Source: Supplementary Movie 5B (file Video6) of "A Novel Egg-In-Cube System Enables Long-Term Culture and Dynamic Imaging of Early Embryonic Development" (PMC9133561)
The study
The authors put the contents of quail eggs into a small transparent cube that replaces the shell, keep the embryo on its own yolk, and image it with several microscopes.

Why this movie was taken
It is the tracking analysis of a confocal time-lapse of an untreated transgenic quail embryo, Tg(hUbC:membrane-eGFP), in which all cell membranes are labelled. Filming began at the unincubated, egg-laying stage (EGK-X). The cube was inverted on an inverted confocal and imaged from the dorsal side (5x objective, 11 optical slices of 100 µm, every 10 min). The fluorescence itself is not shown: red marks are computed spots and yellow lines are their tracks, on black. Single panel; the embryo's anterior-posterior orientation is not marked. Printed clock 0:00:00 to 9:10:00 (h:min:s); scale bar 800 µm.

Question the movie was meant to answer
How does tissue move across the blastoderm during the first nine hours or so, in which directions and where, and does the overall size or shape of the tracked area change?

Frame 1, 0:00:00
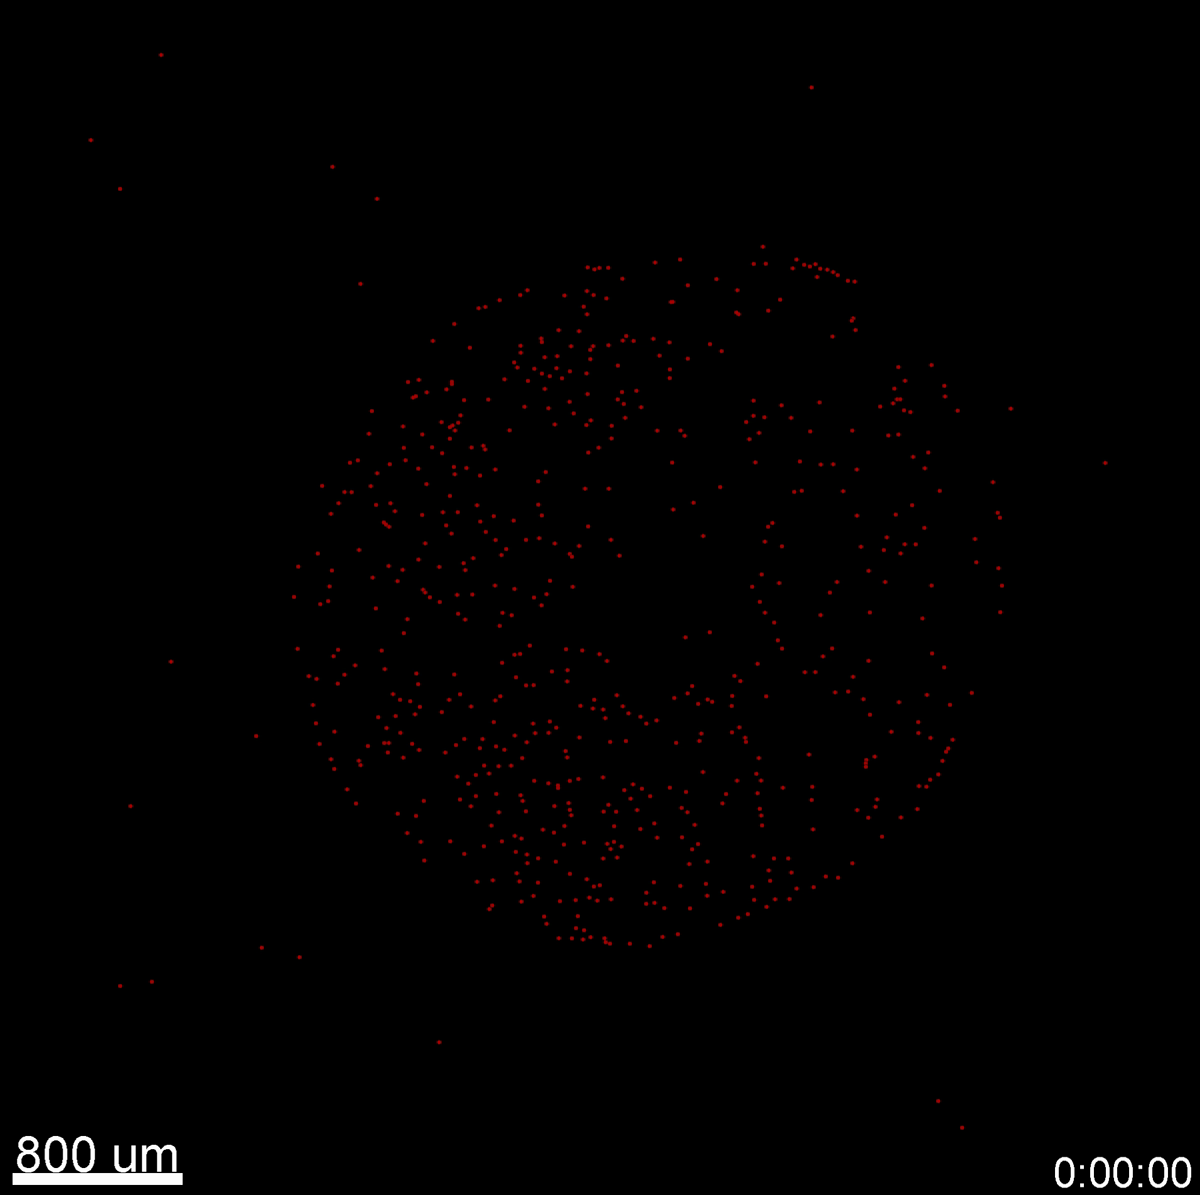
The system is a quail blastoderm at about the moment of laying, a thin disc of cells lying on the yolk. At EGK-X, a central area pellucida, an epiblast sheet over a forming hypoblast, is surrounded by the area opaca, whose cells contact yolk. Work in chick and quail shows that warming restarts development: edge cells crawl outward on the vitelline membrane, spreading the sheet over the yolk (epiboly), while tension and cell rearrangement along the embryo margin drive paired, vortex-like epiblast flows that precede the primitive streak. The tracking asks which of these movements occur here, and whether the disc grows.

At time zero the blastoderm is roughly circular and about 3.3 mm across, its border picked out by arcs of spots. No tracks exist yet, so nothing can be said about motion. The several hundred spots are far fewer than the tens of thousands of cells expected at this stage, so each probably follows a bright patch of membrane-eGFP rather than one cell. Spots are sparse near the centre, perhaps over the area pellucida, but uneven detection could also explain this; it does not mean cells are missing. The few outlying spots are probably not blastoderm. Without a visible streak or axis, posterior cannot be assigned.

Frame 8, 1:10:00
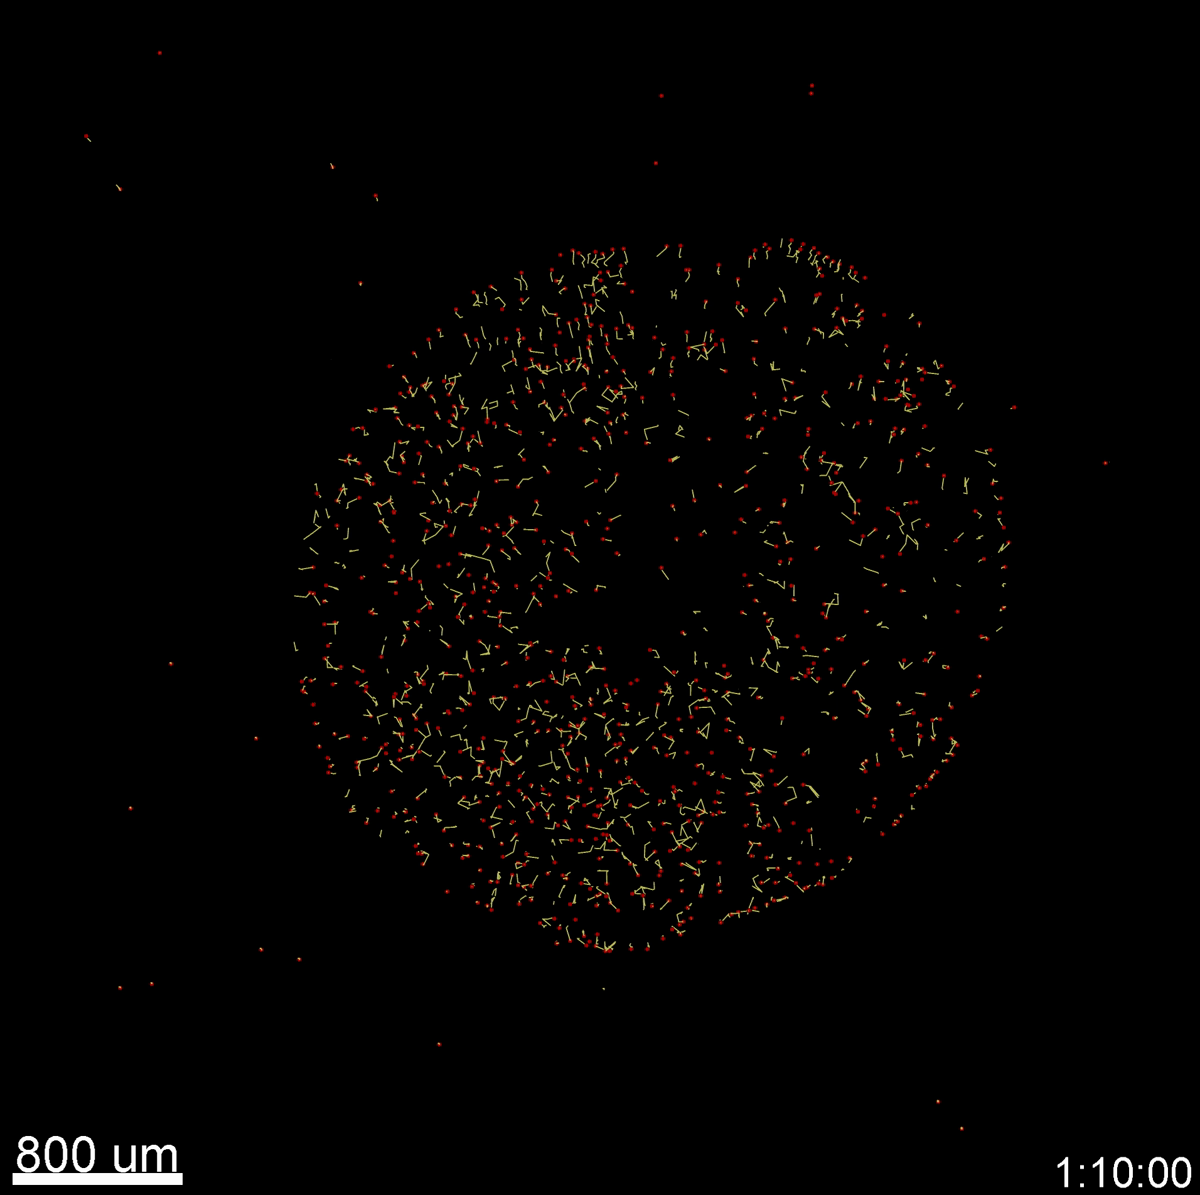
The blastoderm has begun to move, though not as one coordinated flow. The clearest displacement is along one stretch of margin, where border spots advanced steadily outward by roughly 60-80 µm, about 1 µm/min, leaving short tracks aligned roughly perpendicular to the edge. The rest of the border barely shifted, so the disc remains about 3.3-3.4 mm across and nearly circular. Spots outside the disc moved much less, so whole-field drift does not explain this advance. It could be early, uneven epiboly, with edge cells crawling on the vitelline membrane, or the disc settling and flattening as the egg warms.

Inside, most tracks are short zigzags pointing in all directions, with no paired vortices. They probably mix local cell jostling with spots jumping between bright membrane patches. More spots are now tracked, but this is not a measure of proliferation. The persistent sparse centre fits area pellucida, though weak detection remains possible.

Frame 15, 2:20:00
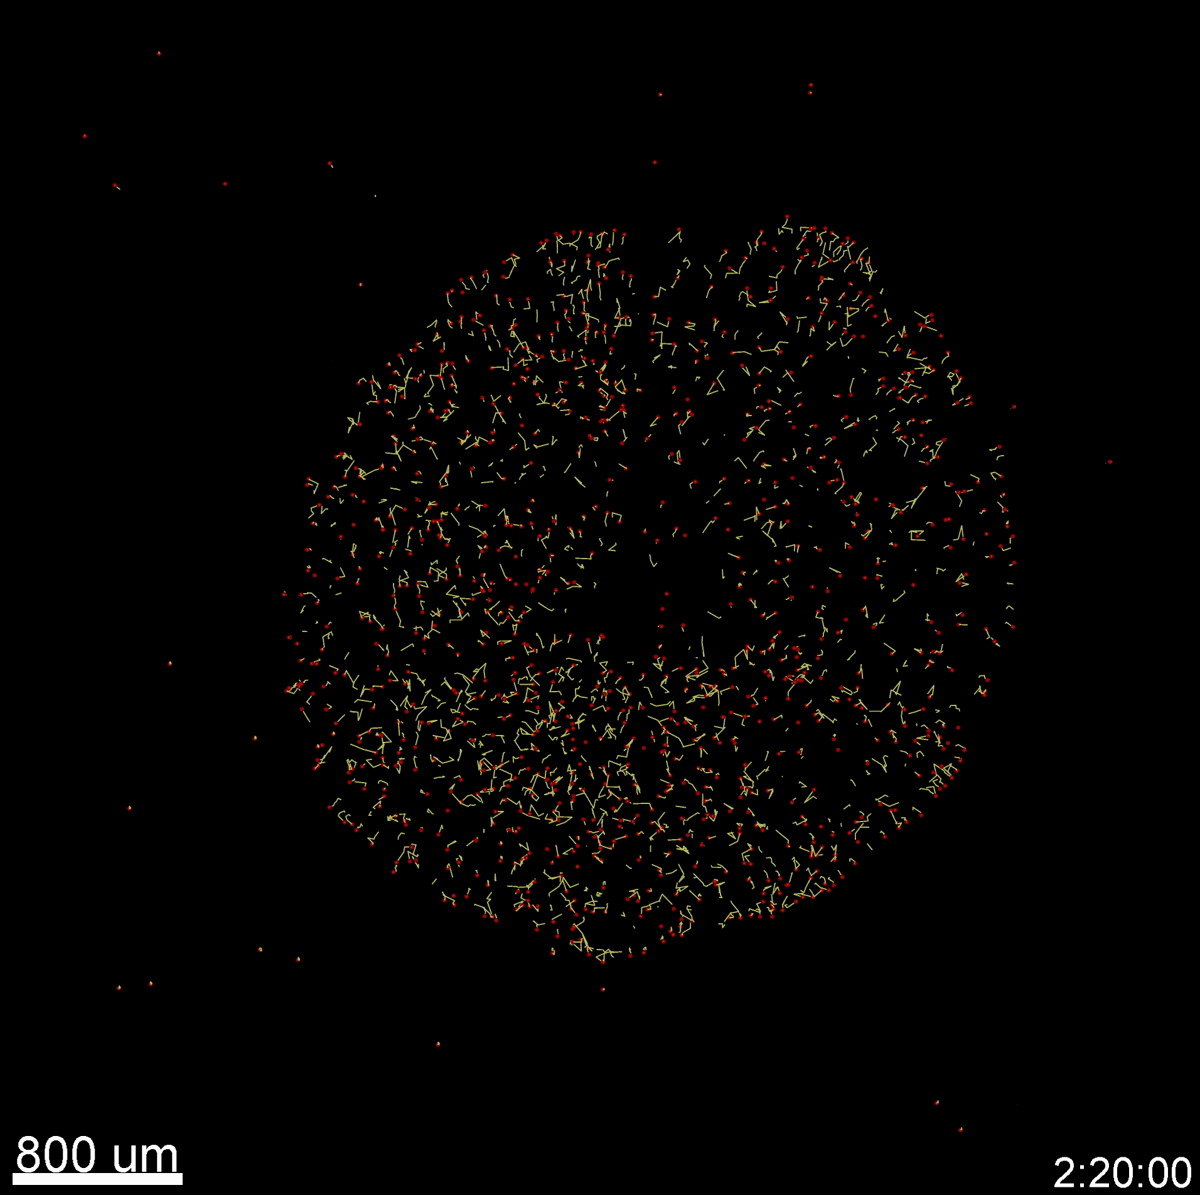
The blastoderm is now spreading along more of its circumference, though unevenly, which strengthens the case for early epiboly. The margin that led before has advanced roughly another 80 µm, still near 1 µm/min. The two flanks have moved outward by perhaps 40-50 µm, and the side opposite the leading margin less. The disc is therefore about 3.45-3.5 mm across, while spots beyond it stayed nearly still. Behind the leading margin, many tracks also align radially, suggesting that tissue follows the edge. Crawling edge cells may be pulling the sheet, but flattening of the disc could add to this.

Elsewhere, tracks remain short and mixed in direction, without paired vortices or an identifiable axis. More spots now appear in the formerly sparse centre, without converging tracks to suggest that cells streamed in. Improved detection, as signal or focus changes, is more likely, so the earlier match between sparse spots and area pellucida is weakened.

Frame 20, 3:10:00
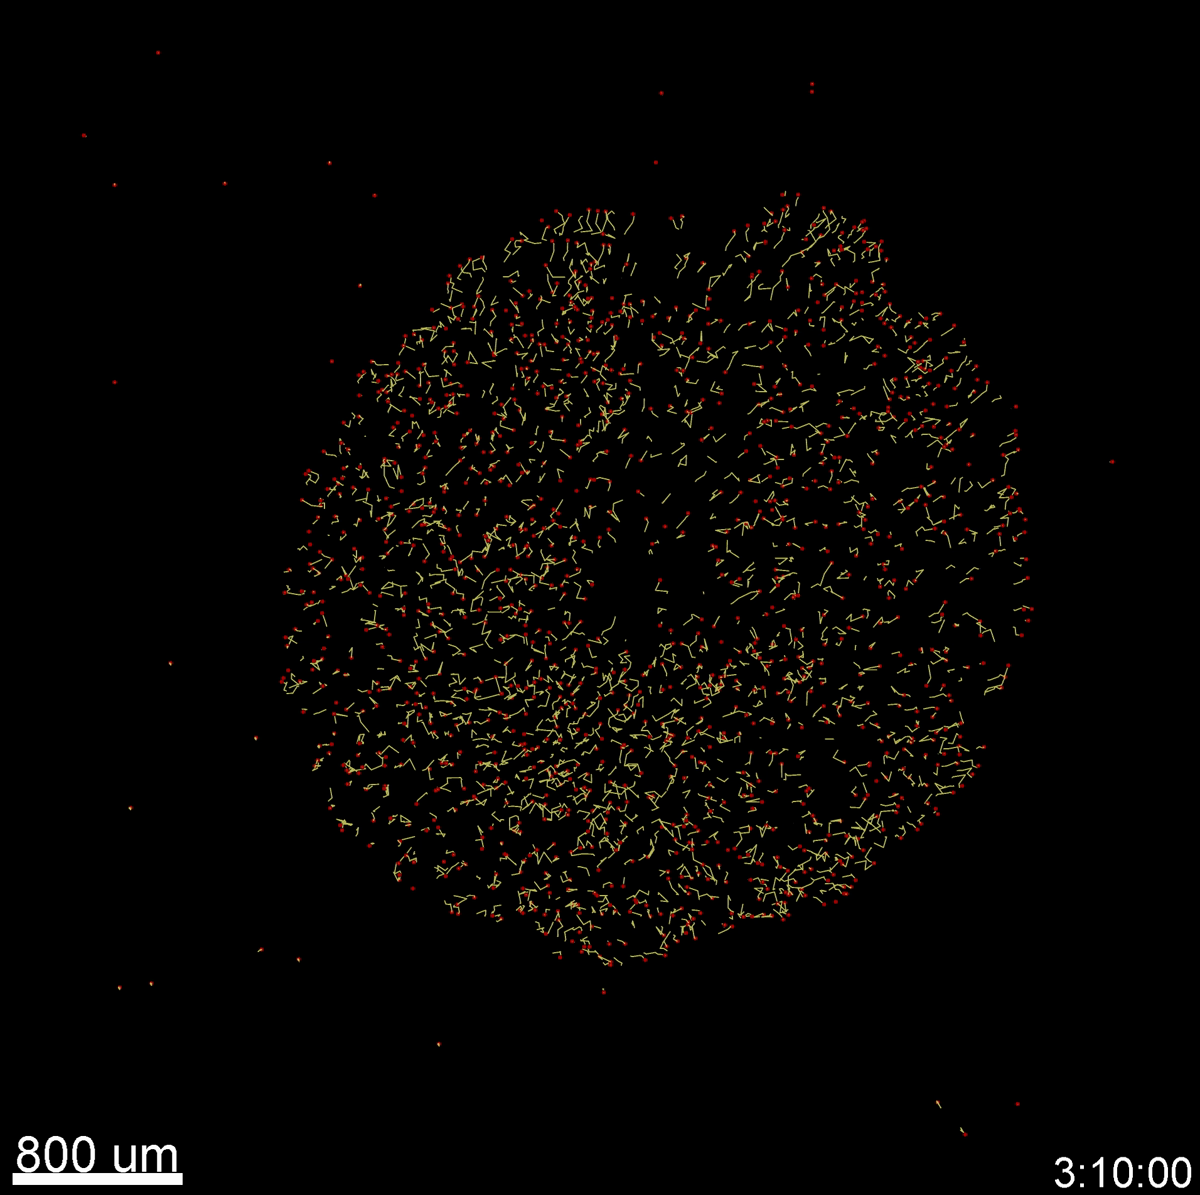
The blastoderm keeps spreading lopsidedly, and between 2:30 and 2:40 the whole disc also slips sideways in one step. Centre, flanks and rim all shifted together by about 35 µm, obliquely toward the leading margin and one flank, while outlying spots moved only about 5 µm. Each track line keeps roughly the last 50 minutes, so this single slip leaves many parallel, oblique tracks; they do not show lasting flow or tissue towed by the edge. The cause of the slip is not visible; the embryo may have slid on its yolk.

The slip explains part of the asymmetry. The leading margin advanced 90-110 µm in 50 minutes, about a third of it by slipping, and the flank on the slip side about 70 µm. The other flank and the far margin gained only 10-20 µm because the slip carried them back inward. The disc is now roughly 3.55 by 3.7 mm, so it did also expand.

With the slip set aside, tissue near the centre drifts toward the leading margin at about 1 µm/min when neighbouring spots are averaged, although single tracks look mixed. Without clear return streams at the sides, this does not yet identify posterior.

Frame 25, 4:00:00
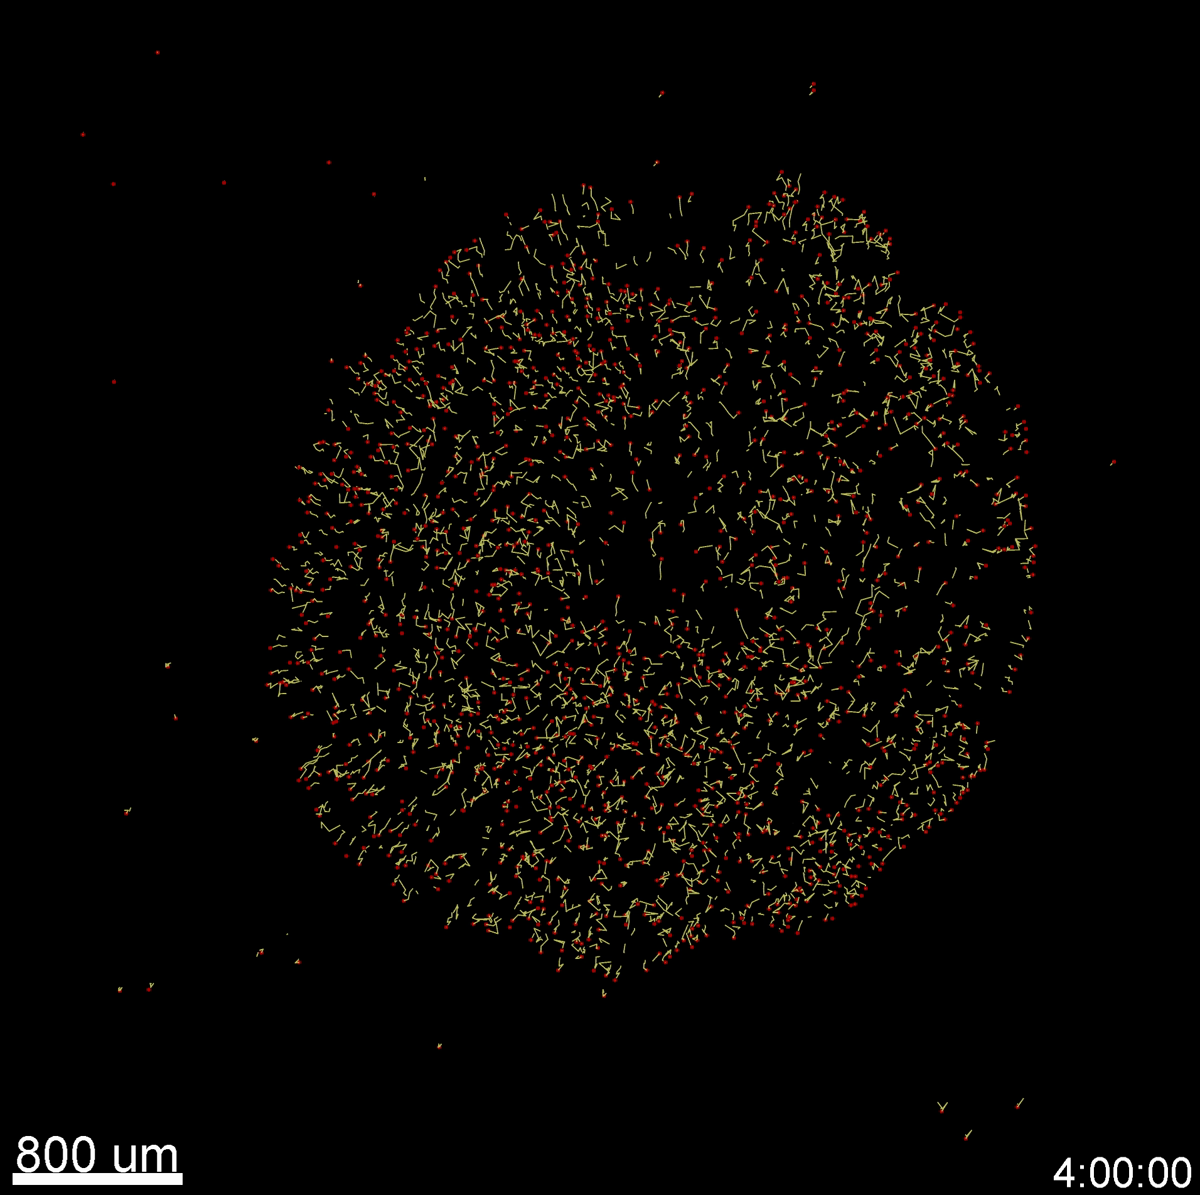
The blastoderm is now spreading outward on several sides at once, which favours true expansion over a simple slide across the yolk. The flank that had stood still moved about 70-80 µm, while the one that led before gained only about 30 µm. The leading margin advanced roughly 60-100 µm, and the far margin about 60-70 µm the opposite way. The disc now measures roughly 3.65 by 3.85 mm, while spots beyond it moved far less. The parallel oblique tracks vanished after 3:20, as expected once the earlier slip dropped out of the track history. The gap in the leading border meets a straight spot-poor line, so weak detection may explain it.

Inside, a second movement is emerging. Single tracks look mixed, but averaged over neighbours, tissue on the line joining the far and leading margins moves toward the leading margin at about 1 µm/min. Tissue roughly 0.9 mm to either side goes the opposite way at about 1.5-2 µm/min. This resembles the start of the counter-rotating epiblast flows that bring streak precursors to the posterior midline (PMC7511600). If so, the far margin is posterior; the evidence in this short interval is still modest.

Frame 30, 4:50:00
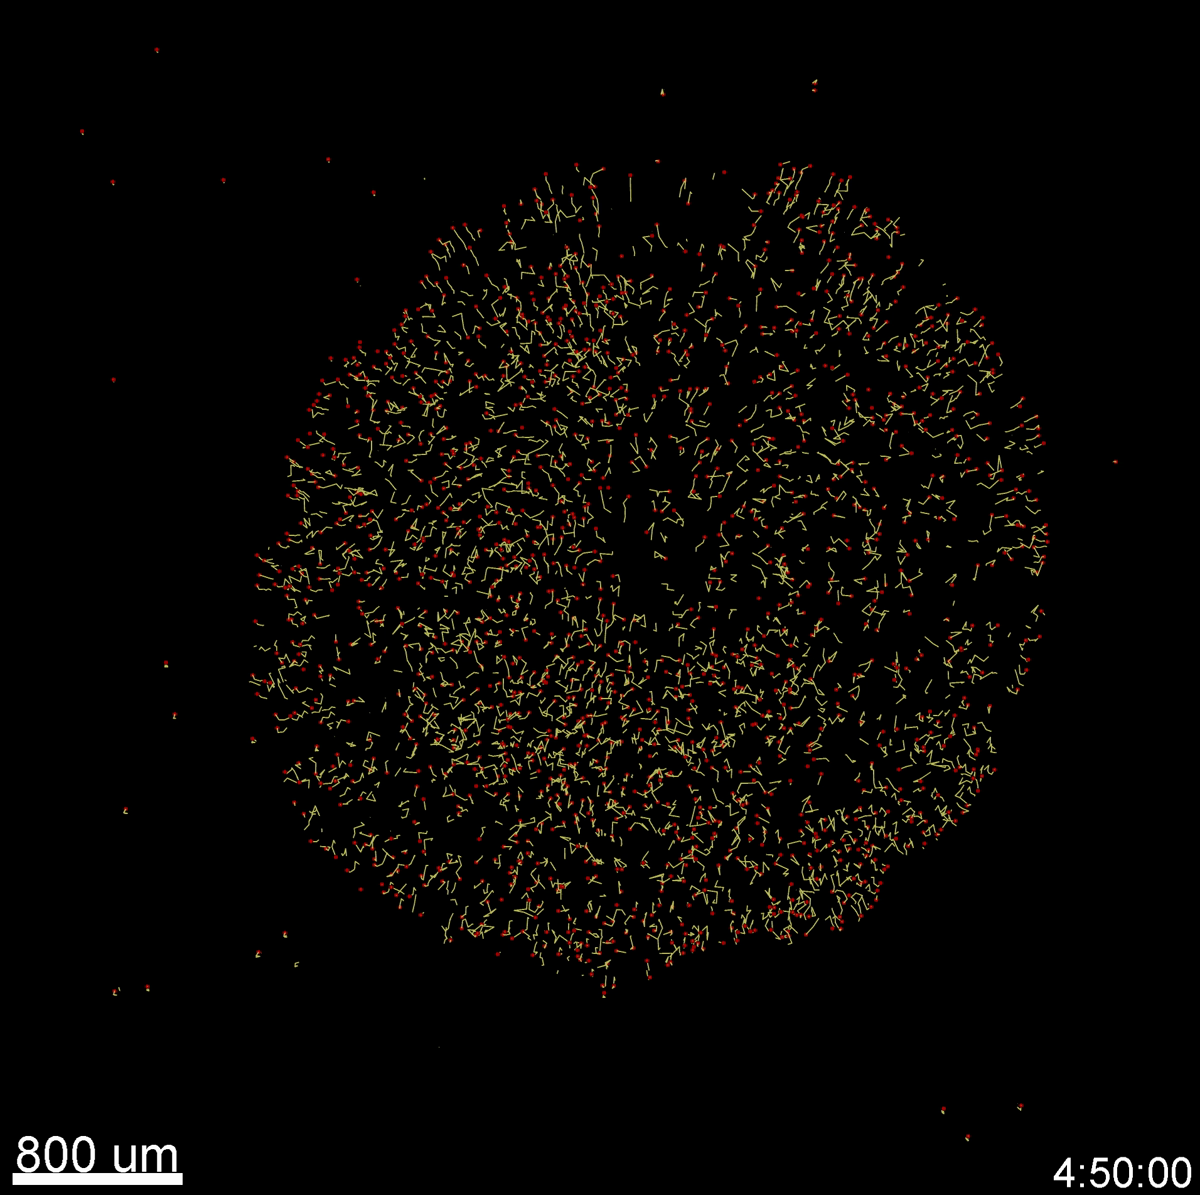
The blastoderm is now running two movements at once: epiboly at the rim and a paired, counter-rotating flow inside. Each flank moved roughly 50-70 µm away from the other, about 1-1.5 µm/min, while outlying spots barely shifted, so the disc widened to about 3.75 mm. The leading margin advanced unevenly, about 40-100 µm, and the far margin mostly paused, leaving the long dimension near 3.9-4.0 mm. Tracks near the rim run outward, across the edge, as expected if crawling edge cells tow adjacent sheet, though flattening could add to it.

Deeper tracks look mixed one by one, but their local averages do not. Tissue along the midline moves toward the leading margin at about 2 µm/min, twice the previous pace. From both sides, tissue between the centre and the far margin moves in toward this line at about 1 µm/min, and beyond it tissue returns toward the far margin. This is the arrangement of the vortex flows that precede the streak in chick, which turn within the epiblast while the area opaca spreads outward (PMC7511600). The far margin is therefore probably posterior and the leading margin anterior.

